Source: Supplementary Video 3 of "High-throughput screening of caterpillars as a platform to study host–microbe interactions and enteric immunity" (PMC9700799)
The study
The authors use large larvae of the tobacco hornworm Manduca sexta as an imaging model for gut inflammation and host–microbe interactions, scanning them with CT, MRI, PET and optoacoustic tomography.

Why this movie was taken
It belongs to the setting-up of the imaging. Contrast agent is injected into the dorsal vessel, the insect's heart equivalent, in an open circulatory system. The movie shows micro-MRI cine loops of this vessel in four side-by-side panels: the first three (a–c) are sagittal views, the fourth (d) is an axial view. White lines label "Heart" (dorsal vessel) and "Midgut" in every panel. Images are greyscale MR signal; there is no fluorescent marker. The caption does not state the larva's treatment, whether contrast agent is present, the frame interval, playback speed or scale. Cine loops may repeat the same frames, and panels may not share one time base.

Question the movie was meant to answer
What can micro-MRI show of the dorsal vessel over time, in sagittal and axial views, relative to the midgut?

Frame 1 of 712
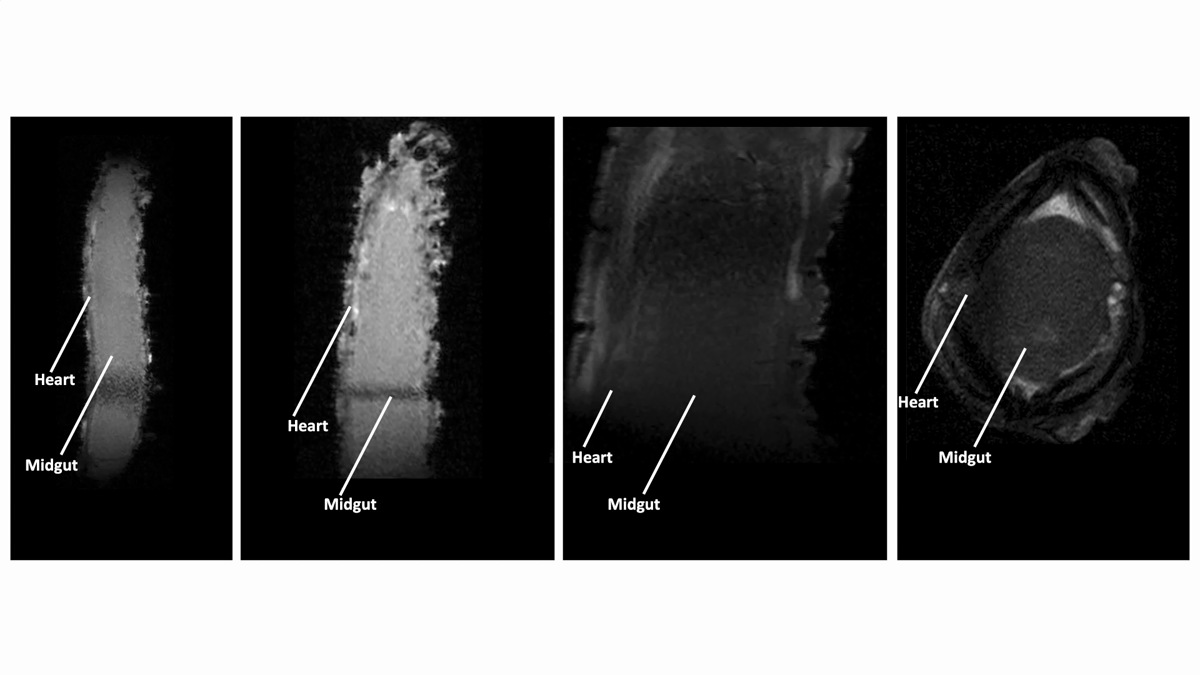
The *Manduca* larva circulates hemolymph with a muscular tube, the dorsal vessel, which runs just under the dorsal body wall. In insects generally, hemolymph enters the abdominal heart through paired valves (ostia), although in mosquito larvae the ostia are inert, hemolymph enters only at the tail end and flow runs solely toward the head [PMC5027632]. Contraction waves drive it forward through the aorta, and it then spills into the open body cavity and bathes the organs directly. It carries nutrients, hormones and immune cells, while air-filled tracheae deliver most of the oxygen. An agent injected into the vessel should therefore reach the outer face of the midgut without passing through capillaries. The cine loops test whether MRI can resolve the vessel's motion beside that gut.

Here the midgut fills most of the body, as expected of a feeding caterpillar. In cross-section it is a large, fairly uniform oval, with brighter tissue or fluid, probably fat body or hemolymph, in the gaps around it. The heart lies in the narrow space between gut and dorsal wall, and bright patches and streaks mark this region in the sagittal views. The dark band across the two whole-body views is probably an imaging effect, not a gut constriction. A single frame cannot show whether the heart is contracting or filling, or whether contrast agent is present.

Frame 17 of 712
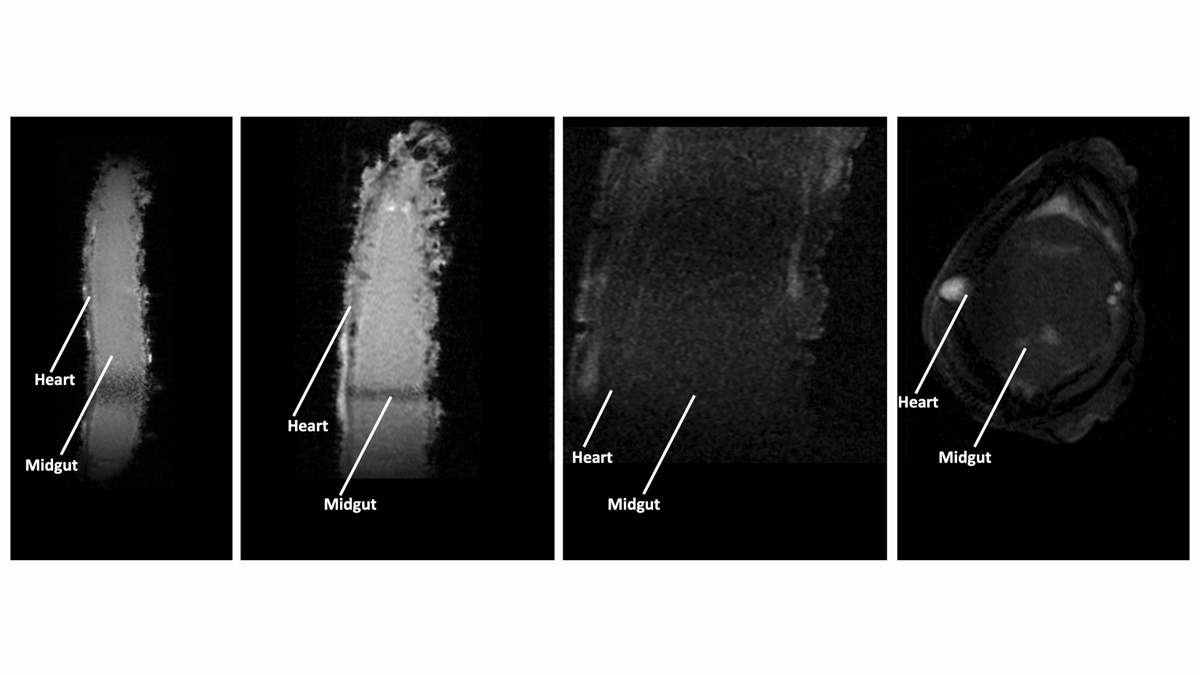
The dorsal vessel now carries a strong signal, most simply read as hemolymph entering its lumen. In cross-section, the heart begins as a small faint spot in the dorsal space, changes little at first, then brightens and widens quickly into an oval. In the wider sagittal view, a continuous bright streak appears along the dorsal side of the gut, but only in the lower, probably posterior half of the vessel. The farther forward patches have faded, so the vessel does not fill along its whole length at once. In insects generally, the heart relaxes with help from elastic suspension and alary muscles, drawing hemolymph in.

Volume alone may not explain the brightness. Fresh hemolymph flowing into the slice raises signal in some MR sequences, as shown in *Manduca* pupae [PMC3061581], and so can arriving contrast agent. The midgut keeps its outline. In cross-section, gut, skin and surrounding tissue all lose about a third of their signal as the heart brightens, most simply a change of display scale. The close sagittal view becomes grainier, but the midgut's mean signal there does not fall, so this is noise, not a tissue response.

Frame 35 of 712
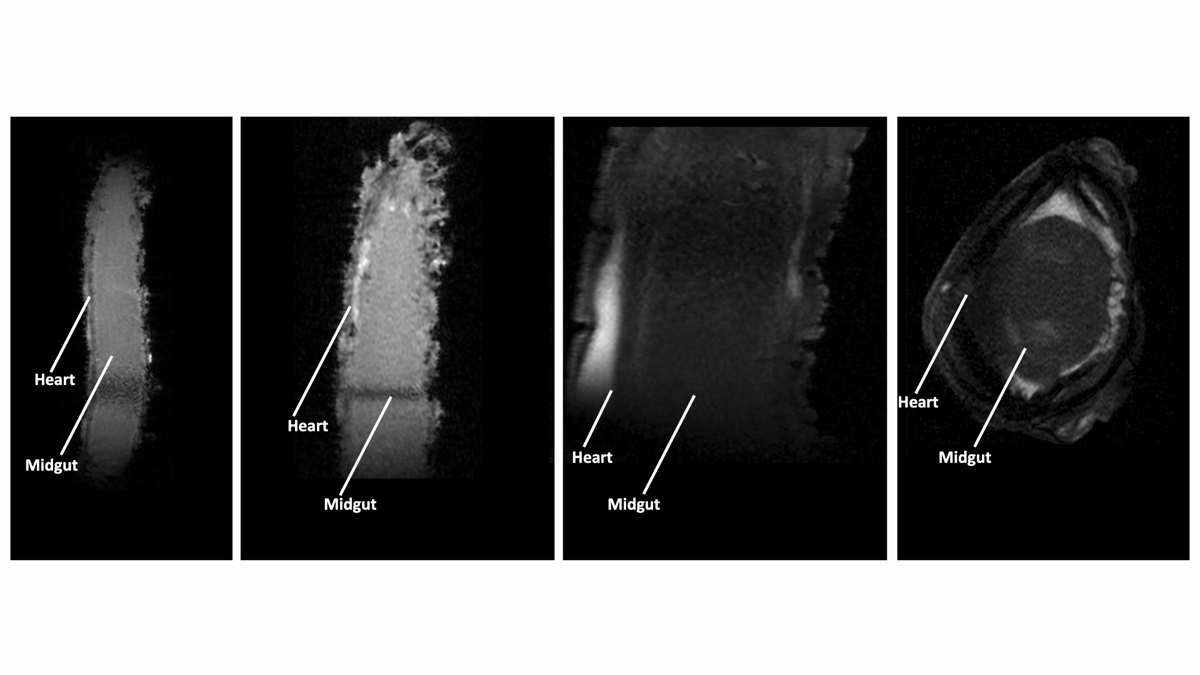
The dorsal vessel pushes hemolymph along its length. In the wider sagittal view, the bright column first spans the vessel, then leaves its lower stretch and extends upward, toward what is probably the head, before breaking into patches. This fits a tail-to-head wave of contraction behind a moving bolus, so the streak in the lower vessel is better read as hemolymph in transit than as local filling.

In cross-section, the heart grows to a full oval, holds briefly, then shrinks quickly to a faint spot. This loss of signal argues against steady agent accumulation, though agent could still be present. The close sagittal view does the opposite: its heart brightens abruptly into a spindle tapering toward the upper end, probably from inflow or filling. The panels thus cannot be read as one simultaneous beat.

As the cross-sectional heart empties, the whole section brightens again, but the rim of fluid or tissue on the gut's far side brightens more than gut, skin or prolegs do. It starts to do so while the heart is still full. Hemolymph shifting in the body cavity or motion-sensitive signal could explain that extra rise; discharge from the heart alone does not.

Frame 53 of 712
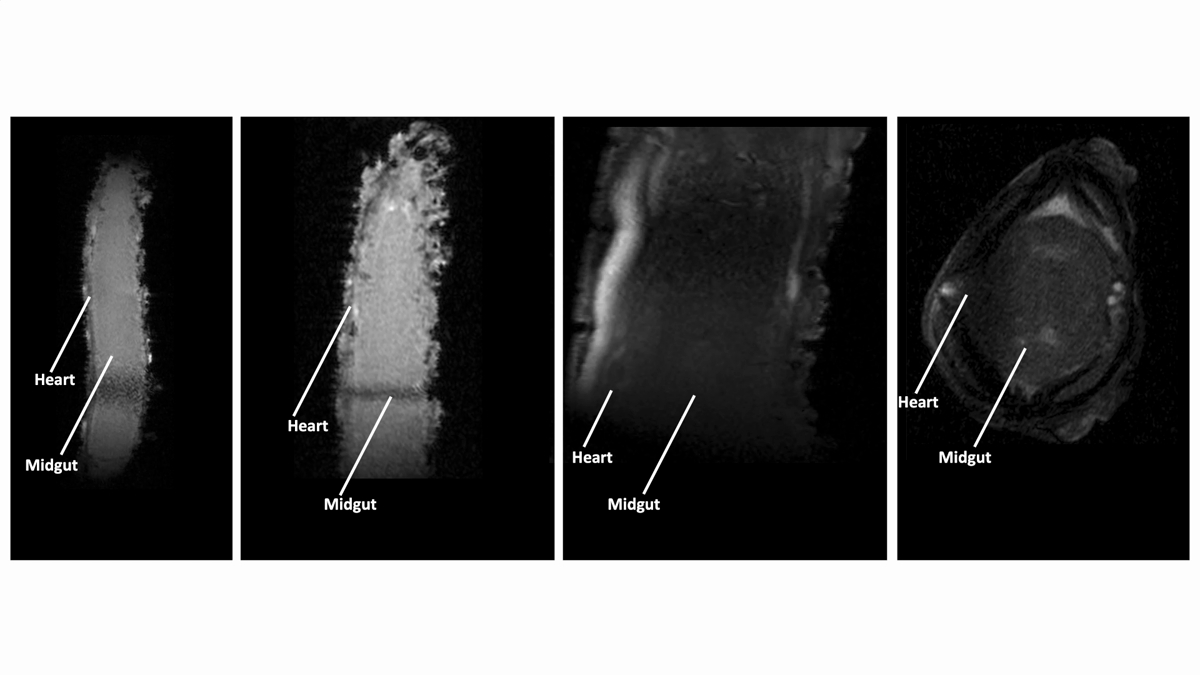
The heart fills from its lower end forward and then narrows as it drives hemolymph along the body. In the close sagittal view, the filled column lengthens step by step toward the probable head end, stays full briefly, then abruptly thins to a slender column. Its lowest stretch starts to thin first, while the forward stretch is still at full width, and the lower stretch thins most. That order fits contraction starting toward the tail and pushing fluid forward, although slowing inflow could also reduce the lower signal.

The vessel loses about half its width at mid-length. Nearly all of this comes from the gut-facing edge drawing back toward the dorsal wall, while the outer edge stays in place. Probably the vessel's suspension holds its dorsal side against the body wall, so contraction pulls mainly the free side inward. The midgut does not visibly shift with it.

In cross-section, the heart starts to brighten again as a small spot, but these images repeat those of the first filling down to the noise grain. The loop has restarted, so this is not a second beat. The dimming of the rim around the gut belongs to the same replayed cycle.

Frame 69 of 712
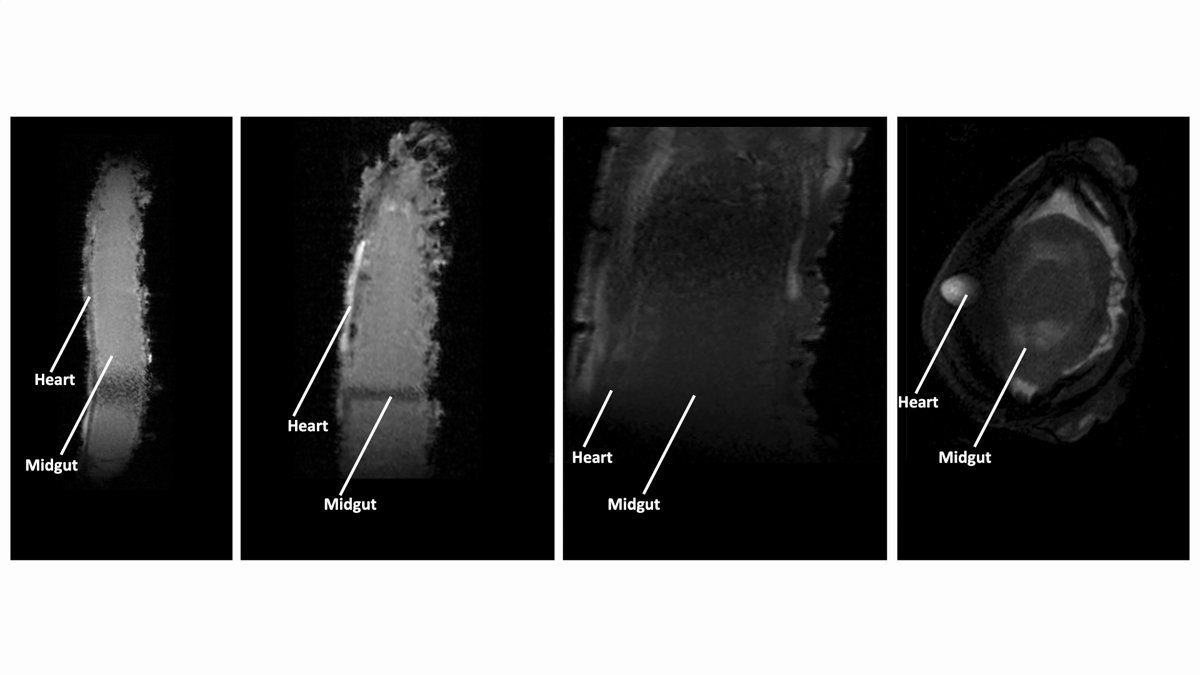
The wider sagittal view shows the forward pulse again, but as a replay: vessel and midgut grain match the first pass, so it adds no independent beat. The vessel lights first in its lower, probably posterior stretch. The bright column then extends past the heart label, and its lower end fades while the upper part stays bright. With both the leading and trailing edges advancing, a contraction wave behind a moving bolus fits better than the whole tube filling in place, although inflow may add to the brightness.

The close sagittal view shows new material, the heart finishing its emptying. The slender column dims gradually, then collapses to faint streaks along its whole visible length. That last step is too quick here to show a direction. As it happens, a strip beside the vessel's forward end and a patch near the opposite body wall regain the signal they had lost during filling, possibly hemolymph arriving in the forward body cavity.

The cross-sectional heart replays its filling to a full oval and starts to shrink. The rim around the gut again brightens while the heart is still large, as it must in a repeat, so this is no evidence of a second hemolymph shift.

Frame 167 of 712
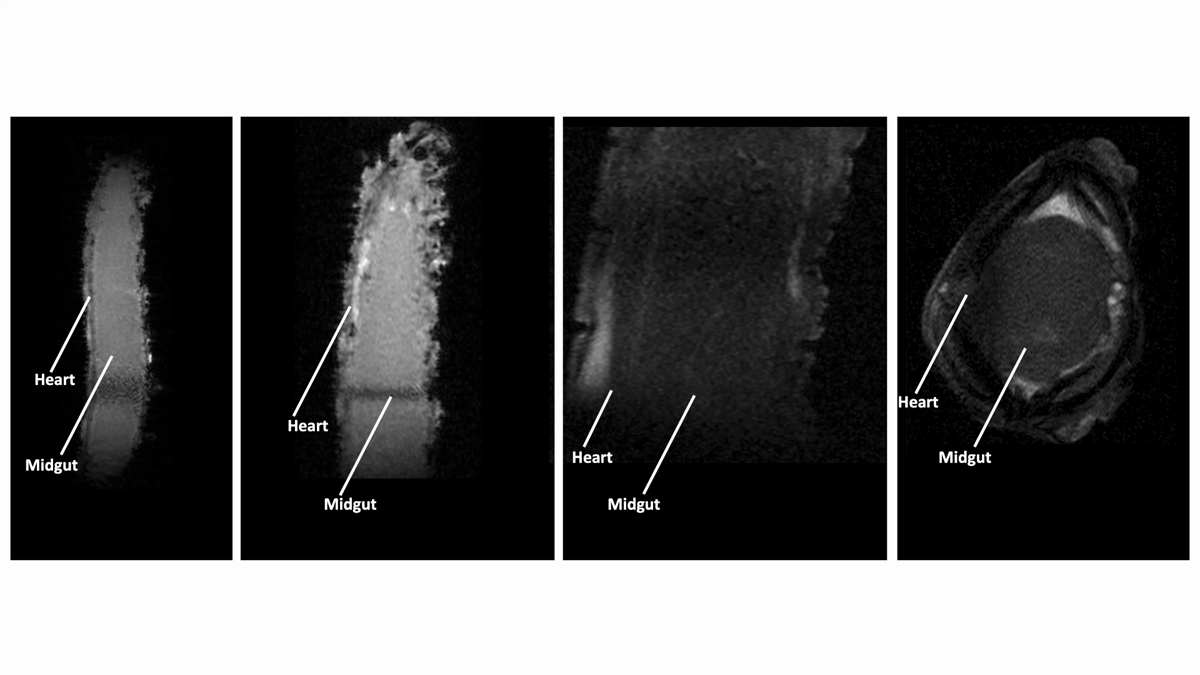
The close sagittal heart runs through one cycle whose images are those already seen, matching in noise grain, so this is the same beat replayed. The lower, probably posterior heart lights first as a faint spindle, swells quickly and extends upward, then thins from below and fades. It is bright for about 30 frames and dim for nearly 40 before the faint spindle returns. The dim phase could be a pause with the vessel narrowed, or slow hemolymph losing MR signal while still inside it.

The cross-sectional heart also replays its filling and emptying and is nearly dark now. Its loop lasts about 41 frames against 68 in the close sagittal view, so the panels run on separate time bases and cannot give one heart rate. Repeated images also cannot show whether agent is building up.

The graininess of the close view returns late in each dim phase and clears as the vessel fills. The midgut's mean signal stays the same through it, so it belongs to the acquisition and not to the tissue. The replay leaves no evidence about how steady the rhythm is.

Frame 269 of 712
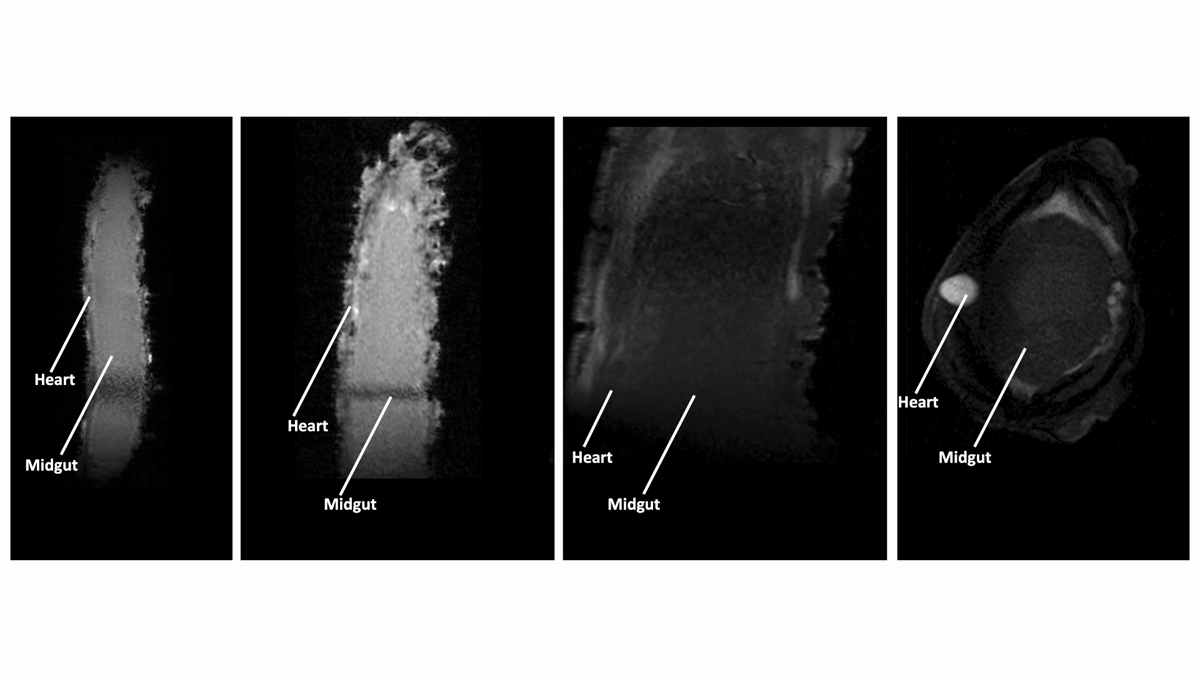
The close sagittal heart replays its filling and emptying and ends just after collapse, narrowed or signal-poor. It goes from a faint spindle to a wide, bright tube quickly, with the filled column lengthening toward the probable head end, then thins from its probable posterior end while the forward stretch stays lit. That order favors contraction driving hemolymph forward, but a replay does not add support. During emptying, the vessel shows as a curved column bending inward beside a notch in the body wall, probably an intersegmental fold, so it stays continuous past the fold.

In cross-section, the heart fills to an oval, empties and refills, so its near-dark state was one phase of the cycle.

The surroundings show two effects at once. As the heart fills, gut, skin, prolegs and the tissue around the gut all dim by a similar fraction, and image noise drops with them, which points to a general change of signal scale. As the heart empties, however, the rim on the gut's far side brightens clearly more than the gut interior. A local shift of hemolymph or a flow effect therefore remains possible for that rim.

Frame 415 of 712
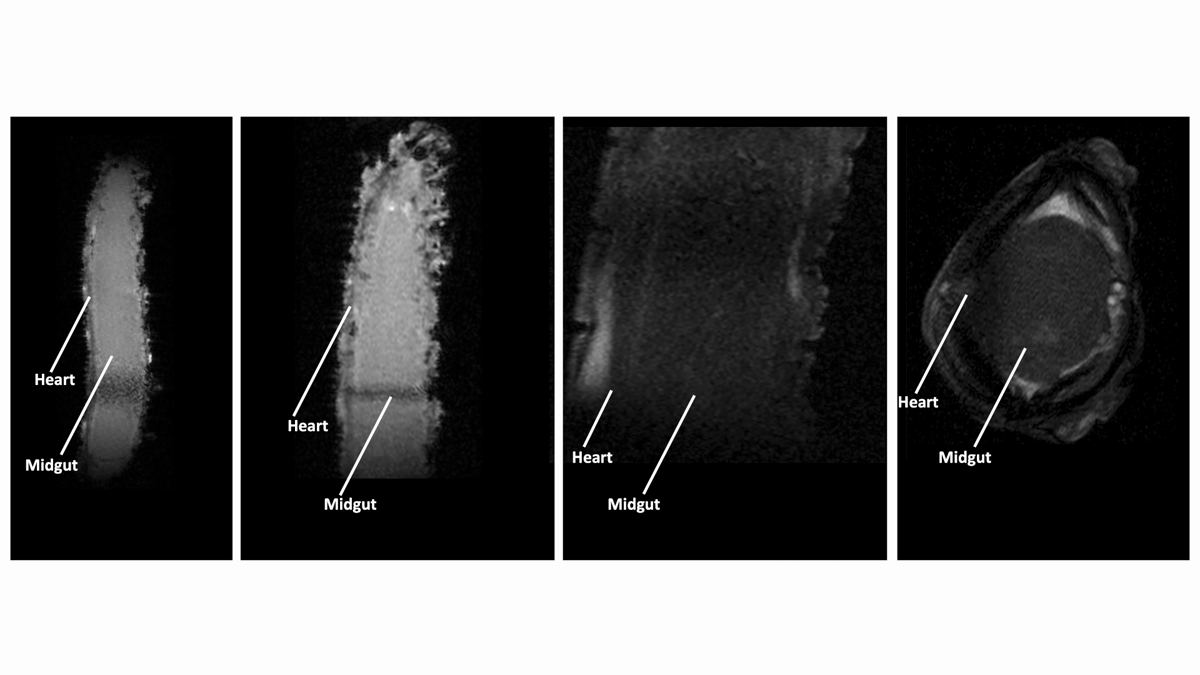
The close sagittal heart appears to beat early once, but the recording has been cut. At about frame 357 the vessel jumps in one step from nearly dark to a wide, almost full tube, without the faint spindle and the forward-lengthening column that precede every other filling. The dim phase before it is also cut short. The images on either side each match known stages of the loop, so a stretch of the cycle has been skipped, and this is not a premature beat. The remaining cycles in this interval run in the usual order: filling, narrowing from the probable tail end, then a dim phase until now, when hemolymph signal returns to the lower stretch.

The wider sagittal view suggests that this lower stretch is not where the pulse begins. There the vessel lights near its lower, probably posterior end, and the bright column then passes the heart label and breaks up farther forward. The close view probably catches a bolus arriving from behind, though local inflow through ostia could add to it. The cross-sectional heart shows no matching jump and again fades nearly to background between fillings. Because it replays one cycle, it cannot test whether agent accumulates.

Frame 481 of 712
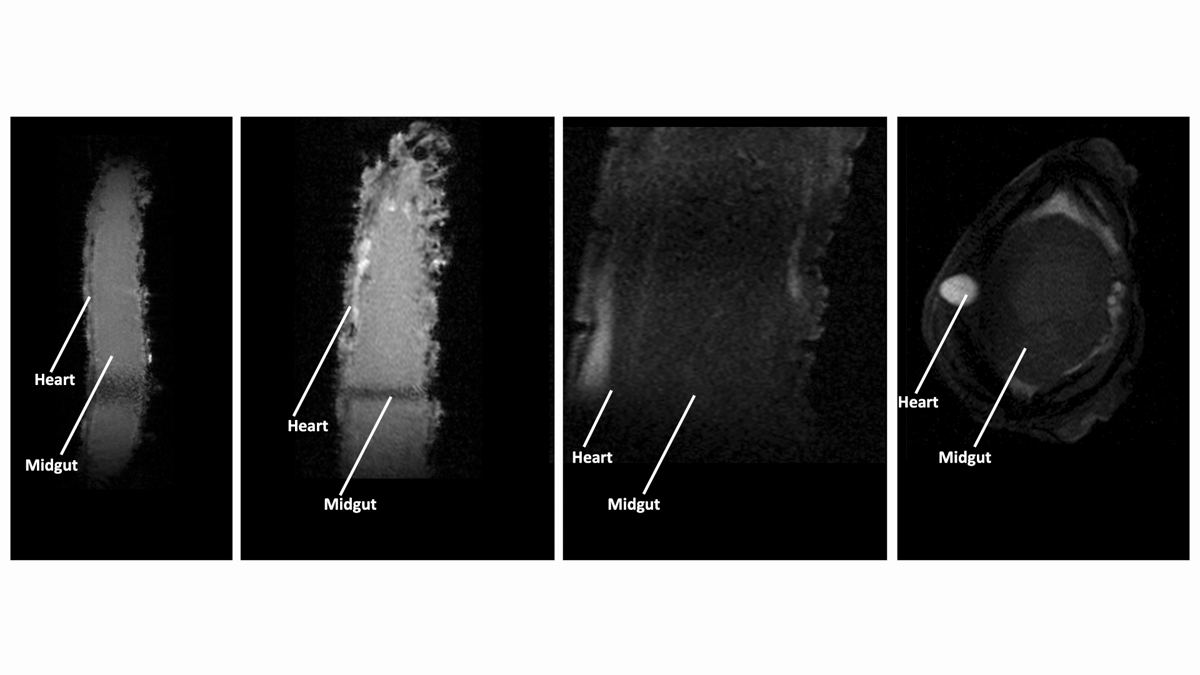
The close sagittal heart ends where it started, dim with hemolymph signal just reappearing in its lower stretch, as a replayed loop must. Vessel size, midgut outline and body wall therefore show no change, but this says nothing about the stability of the living heart.

The cycle does suggest where the pulse goes. As the bright column reaches the probable head end and then fades, a fainter strip on its gut-facing side and a patch near the opposite, ventral body wall brighten there by roughly a third to a half. Both fade again before the next filling, while the midgut signal stays flat. Hemolymph displaced into the forward body cavity is one possible source, since the open circulation must return it outside the vessel, but tissue movement or flow-sensitive signal could look the same.

The cross-sectional heart goes from near-dark to full and back to small before filling again. These are repeats of one stored cycle, so they cannot show whether agent accumulates in it.

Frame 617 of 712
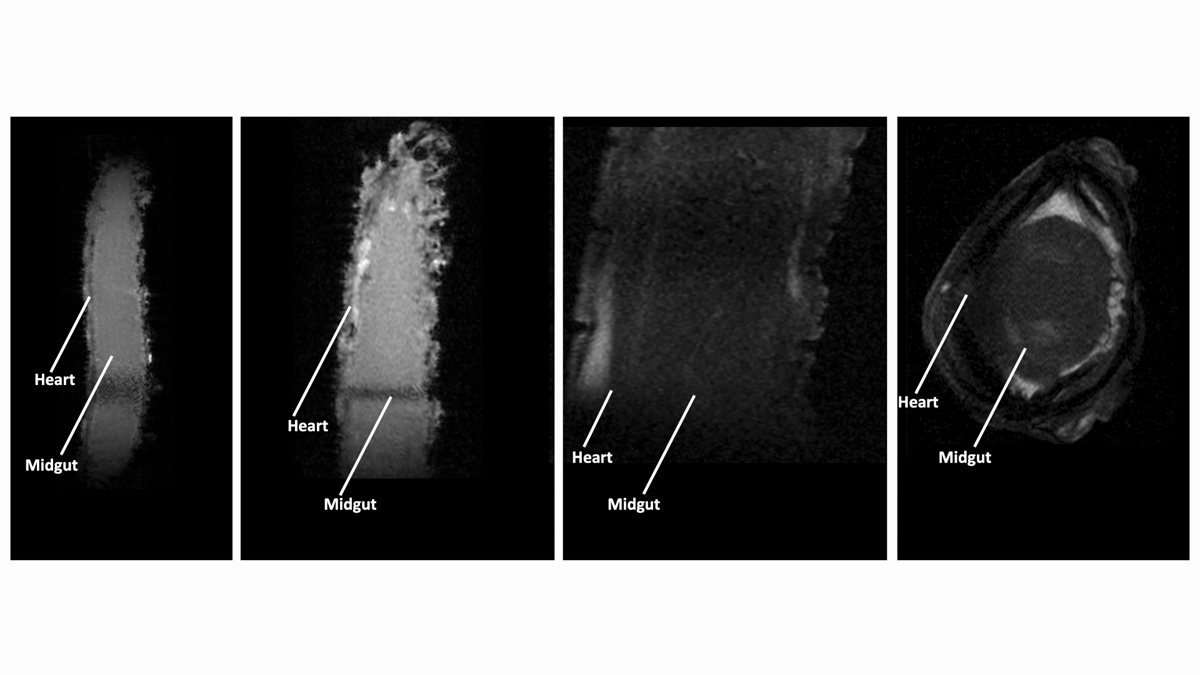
The close sagittal heart again ends dim, with hemolymph signal returning to its lower stretch, while the midgut and body wall keep their shape. The start and end states match down to the noise grain, as they do one loop apart throughout, so the movie replays one stored beat and cannot show whether the heart recovers fully from beat to beat.

Within that beat, the column fills from below, and narrowing from the probable tail end leaves a curved column. A faint strand beside its forward end appears while that column is still bright, and weaker strands then show between the lower heart and gut. They outlast the bright heart and fade before refilling. Probably hemolymph moves through the surrounding space as the heart narrows, though tissue displacement remains possible.

The cross-sectional heart is near-dark now after its loop has filled and emptied several times. Its return to near-dark shows only that the stored cycle contains an empty phase.

